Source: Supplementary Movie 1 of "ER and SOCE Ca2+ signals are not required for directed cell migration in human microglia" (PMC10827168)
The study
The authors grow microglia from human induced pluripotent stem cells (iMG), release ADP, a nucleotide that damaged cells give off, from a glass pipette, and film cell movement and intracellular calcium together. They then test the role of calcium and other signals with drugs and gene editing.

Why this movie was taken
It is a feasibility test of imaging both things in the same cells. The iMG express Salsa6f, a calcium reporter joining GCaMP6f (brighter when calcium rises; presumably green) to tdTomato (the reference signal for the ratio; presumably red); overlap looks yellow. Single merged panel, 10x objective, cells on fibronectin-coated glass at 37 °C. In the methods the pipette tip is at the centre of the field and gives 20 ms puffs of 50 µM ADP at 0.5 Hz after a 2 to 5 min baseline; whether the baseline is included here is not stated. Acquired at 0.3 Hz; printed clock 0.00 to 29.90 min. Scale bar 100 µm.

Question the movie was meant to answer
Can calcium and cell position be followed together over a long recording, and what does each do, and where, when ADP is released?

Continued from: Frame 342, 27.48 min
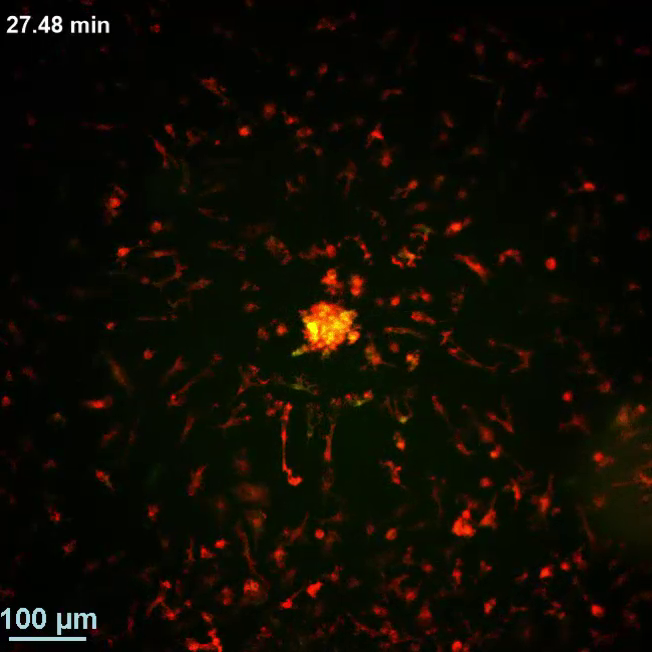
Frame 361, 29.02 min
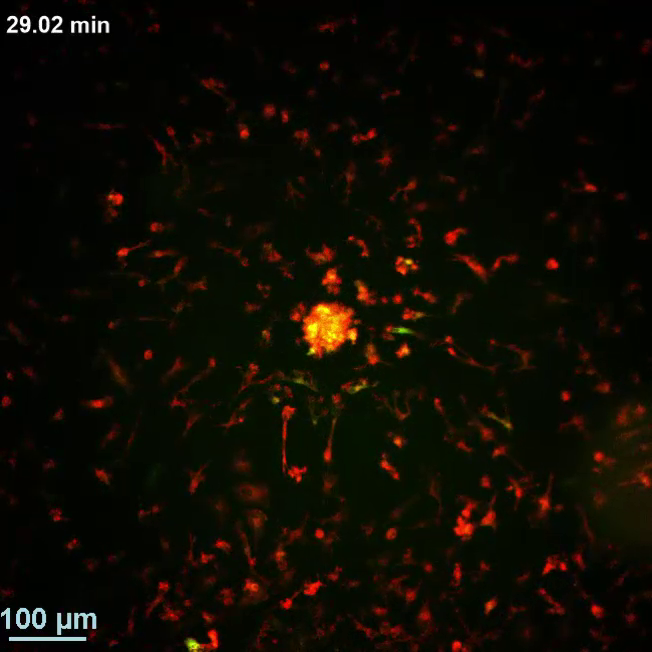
The microglia keep drawing recruits into the central cluster while calcium rises briefly in individual cells, with no new shared wave. The cell stretched from the cluster's edge shortens by about 20 µm, mostly by 28.2 min, leaving a calcium-bright stub. This fits actomyosin contraction pulling its rear in. The cluster becomes rounder, and its brightest patch dims while GCaMP6f stays high across several others.

A cell on the opposite edge flashes at 28.53 min and has partly dimmed by 28.77. Another, about 100 µm out, peaks near 27.97 min and is dim by 28.21. At a similar distance, an elongated cell turns strongly GCaMP6f-positive only at 29.02 min, mainly behind its front; overlapping cells could look the same. Separate store release is likely, whether spontaneous or triggered by local nucleotides.

The looser satellite stays in place, while the pair beside it elongates and shifts about 10 µm, mostly sideways. Among the cells lined up short of the cluster, several fronts, including calcium-raised ones, creep another 10-15 µm inward, while the strand's front does not. Local attraction therefore still acts within about 100 µm, and no sharp barrier holds these cells back.

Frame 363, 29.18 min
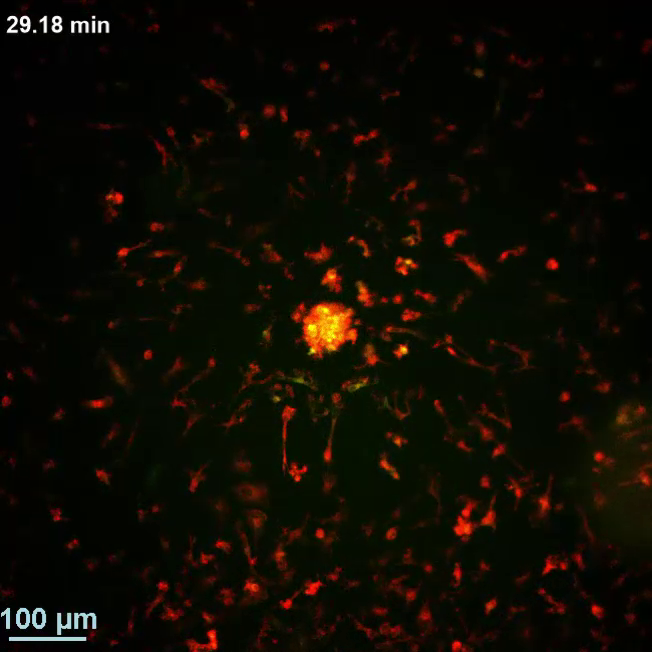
The microglia clear calcium from individual cells within seconds, far faster than they move. The elongated cell about 100 µm from the cluster, strongly GCaMP6f-positive at 29.02 min, is tdTomato-dominated by 29.10 and stays so, making its response a brief spike. Its body now looks like one continuous process, which supports a single cell rather than overlapping ones. A cell about 450 µm out also loses its strong GCaMP6f signal by 29.10, while an elongated one about 260 µm out fades only by 29.18. SERCA and plasma-membrane calcium pumps probably remove the calcium once store release stops. The staggered falls, with other cells unchanged, fit separate endings better than a field-wide loss of ADP.

The cluster keeps raised calcium in several patches, though the edge cell that flashed earlier dims further. None of the dimming cells clearly moves, so these short spikes bring no immediate displacement, and the cells lined up short of the cluster change little over ten seconds.

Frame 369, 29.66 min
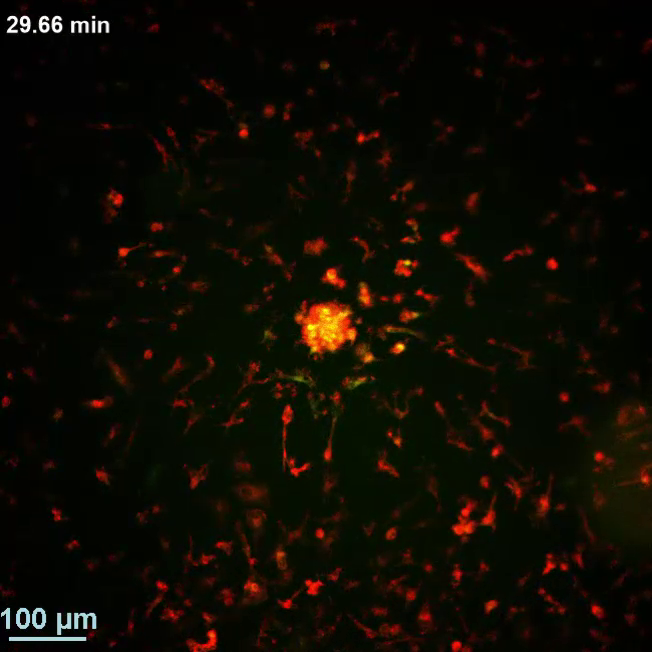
The microglia fire brief, unsynchronised calcium spikes while the cluster holds together, and GCaMP6f then rises in several neighbouring cells at once. A cell about 350 µm out flashes at 29.34 min and fades over the next two frames. The elongated cell about 200 µm out, which has been firing repeatedly, brightens only at 29.42, mainly at one end, and is tdTomato-dominated again by 29.50. A small cell beside the looser satellite flashes at 29.58. Such short signals fit a burst of store release cleared before store-operated entry can sustain it, whether spontaneous or nucleotide-triggered; the regular repeats in one cell favour an internal rhythm.

By 29.66 min, a long-process cell and its neighbour, both within about 100 µm of the cluster on one flank, gain GCaMP6f together. Shared ADP or local nucleotide relay could explain this, but one frame cannot show whether it lasts.

The cluster keeps raised calcium as its outline roughens, probably through protrusion of outer cells. An elongated cell nearby rounds up, drawing in its extension without advancing. Over half a minute the cells lined up short of the cluster move by no more than a few micrometres.

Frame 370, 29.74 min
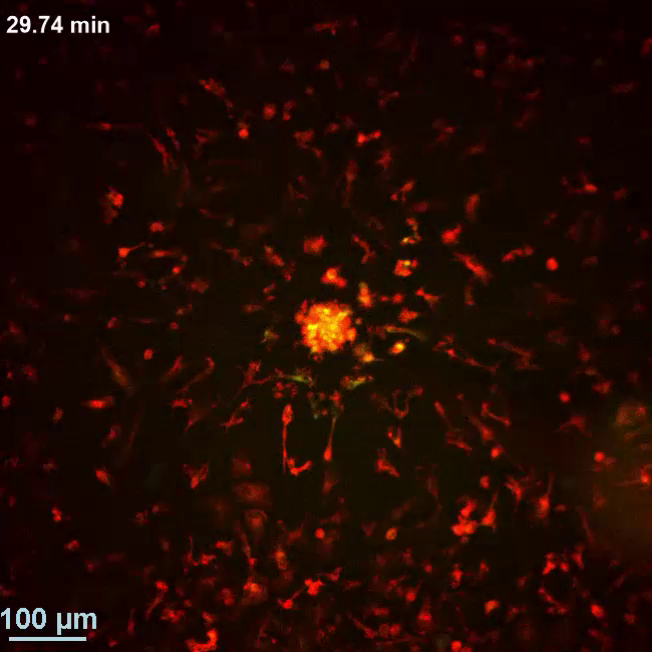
The microglia around the cluster sort into brief and longer calcium responses over these five seconds. Several neighbours within about 100 µm keep raised GCaMP6f, including elongated cells and a rounded one, so the rise seen at 29.66 min was more than a single-frame flash in at least some of them. Continued store release or store-operated entry could hold it up, with ADP or nucleotides from neighbours as the trigger. In contrast, a cell about 110 µm out loses the GCaMP6f signal at its outer end, suggesting a local rise that was quickly cleared. Fainter dimming farther out is uncertain because the colour balance shifts across the whole frame.

Inside the cluster, calcium stays high, and one bright patch near its edge widens slightly. The cluster and the fronts short of it hold position. A thin process appears on a cell beside the cluster, probably too quickly to be new actin growth, so it may have been there already.

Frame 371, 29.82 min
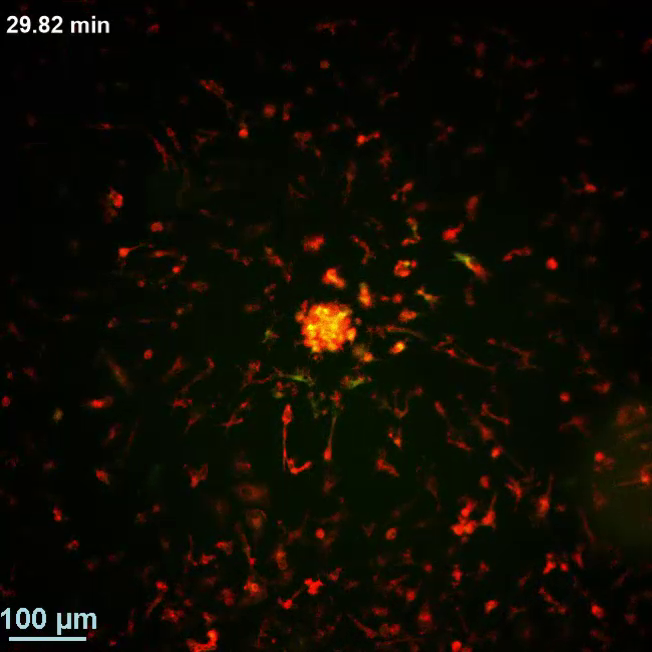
The microglia keep trading calcium signals cell by cell, some rising as others fall within five seconds. About 200 µm from the cluster, an elongated cell turns strongly GCaMP6f-positive, mainly at the end nearer the cluster; it may be the one that flashed at 29.42 min, in which case its stores refilled within half a minute. Another brightens about 135 µm out, and a small cell does so beyond 350 µm. Meanwhile an elongated cell about 100 µm out loses much of its signal, as does the small cell beside the looser satellite. The frame's balance shifts toward GCaMP6f, so these falls are convincing but weak rises are not. Mixed directions argue against one shared ADP pulse and fit independent store release and clearance.

The two GCaMP6f-raised elongated cells on one flank stay raised, so their response is sustained. An edge cell of the cluster brightens while the mass holds position. The thin process noted at 29.74 min is gone, so it was probably noise.

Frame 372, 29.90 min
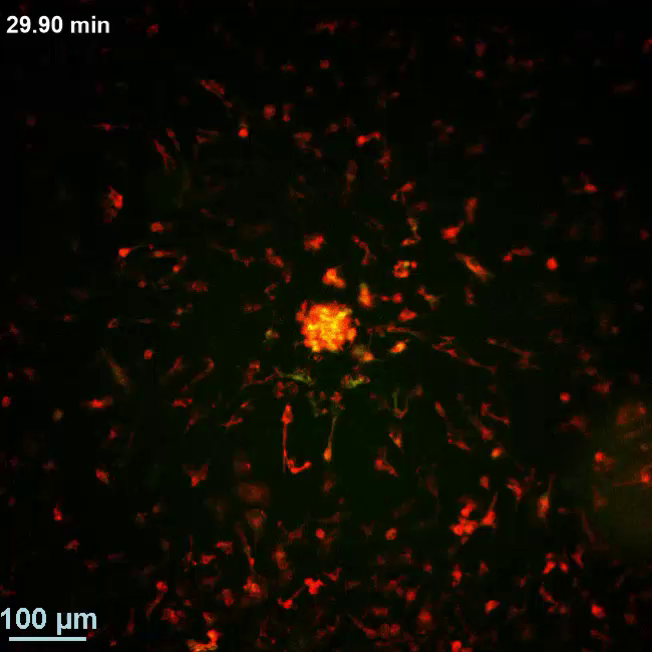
The microglia end the recording still exchanging brief calcium spikes around a stable cluster. The elongated cell about 200 µm out loses most of the GCaMP6f signal at its inner end within five seconds, so its rise was a local spike, probably store release cleared by SERCA and plasma-membrane pumps. The cell about 135 µm out also dims, as does the cluster's edge cell. At a similar distance on another flank, one arm of a branched cell gains GCaMP6f, and a long-stalked cell nearby brightens more weakly. These opposite changes fit independent release better than a shared ADP pulse, though the newest rises rest on one frame.

The two elongated cells near the cluster stay raised, so brief and sustained responses coexist to the end. The cluster keeps high calcium in several patches and neither it nor its neighbours clearly move. Across the half hour, brief spikes bring no visible displacement. The sustained, shared rise is different: it coincided with recruitment from well beyond 120 µm, and while it lasted cells with raised calcium approached faster on average. Single cells nevertheless broke this rule in both directions, so the link may reflect shared exposure to ADP as much as an effect of calcium on migration.

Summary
Human microglia sense ADP, probably through P2Y12/P2Y13, which can release stored calcium and steer actin-driven migration. At 0.00 min the cells were scattered and GCaMP6f was raised mainly near the centre, perhaps from pipette leak or spontaneous activity. At 2.10 min calcium jumped around the centre and spread outward, reaching about 400 µm on one side by 2.42 min, suggesting that puffing had begun. On that side it fell to a plateau that stayed well above rest for nearly 13 minutes; on the opposite side cells within about 230 µm mostly responded weakly or briefly, then more strongly from about 11.5 min. The shared signal collapsed between 14.91 and 15.4 min, near the tip first, probably because ADP delivery stopped or dropped. Approach from beyond about 120 µm largely stopped at the same time, while nearer cells and adherent groups kept joining; a stalled satellite was absorbed by 25.87 min. Outside the cluster most later signals were individual spikes, often lasting one frame, and one cell about 200 µm out fired roughly every half minute. By 29.90 min the cluster was rounded, about 70 µm across, with calcium still raised in several patches.

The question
Largely yes for feasibility: tdTomato keeps cells visible from 0.00 to 29.90 min while GCaMP6f still reports spikes at 29.02-29.90 min. Migration converges on the presumed tip (compare 0.00, 9.11, 18.38 and 29.90 min). Cells 120-230 µm out barely approached before 2.1 min (about 0.3 µm/min), moved inward at 2-3 µm/min during the shared calcium response, and showed little net approach (typically under 1 µm/min) after it. During that response, cells with raised GCaMP6f approached faster than dim ones at every distance (about 2.7 against 1.2 µm/min at 120-230 µm), although individual cells moved with either high or low calcium. In other work, human iPSC-derived microglia needed extracellular calcium for full ADP-driven motility (PMC8906810). The movie does not prove that ADP caused either response or that calcium drives migration, because puff times are unmarked, there is no vehicle control, and both could follow ADP exposure. The merged image gives no calibrated ratio, and overlap in the cluster hides individual cells.

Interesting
1. The shared calcium signal and long-range recruitment ended together near 15 min, while cells within about 120 µm kept arriving. Perhaps the puffs stopped and a small leak kept a short-range gradient, as before 2.1 min. High confidence in the coincidence, moderate in the cause. Test with a marked puff-off, apyrase, and Orai block during steady puffing.

2. Some cells kept firing single-frame spikes in place after the collapse, one about every half minute to the end. An internal store cycle is likelier than ADP pulses. High confidence in the spikes, low in the mechanism; at about five seconds per frame many may be missed. Test with faster imaging, apyrase, and IP3 receptor or SERCA block.

3. Microglia arrived partly as adherent groups, and fusion was selective: one satellite merged by 25.87 min while a looser one stayed apart. The cluster also recovered its calcium within half a minute of the shared drop. Packed cells may hold together by adhesion and sustain signalling with residual or their own nucleotides. High confidence in the mergers, low in the mechanism, since stacking exaggerates brightness. Test with integrin blockade, blebbistatin and confocal ratio imaging.

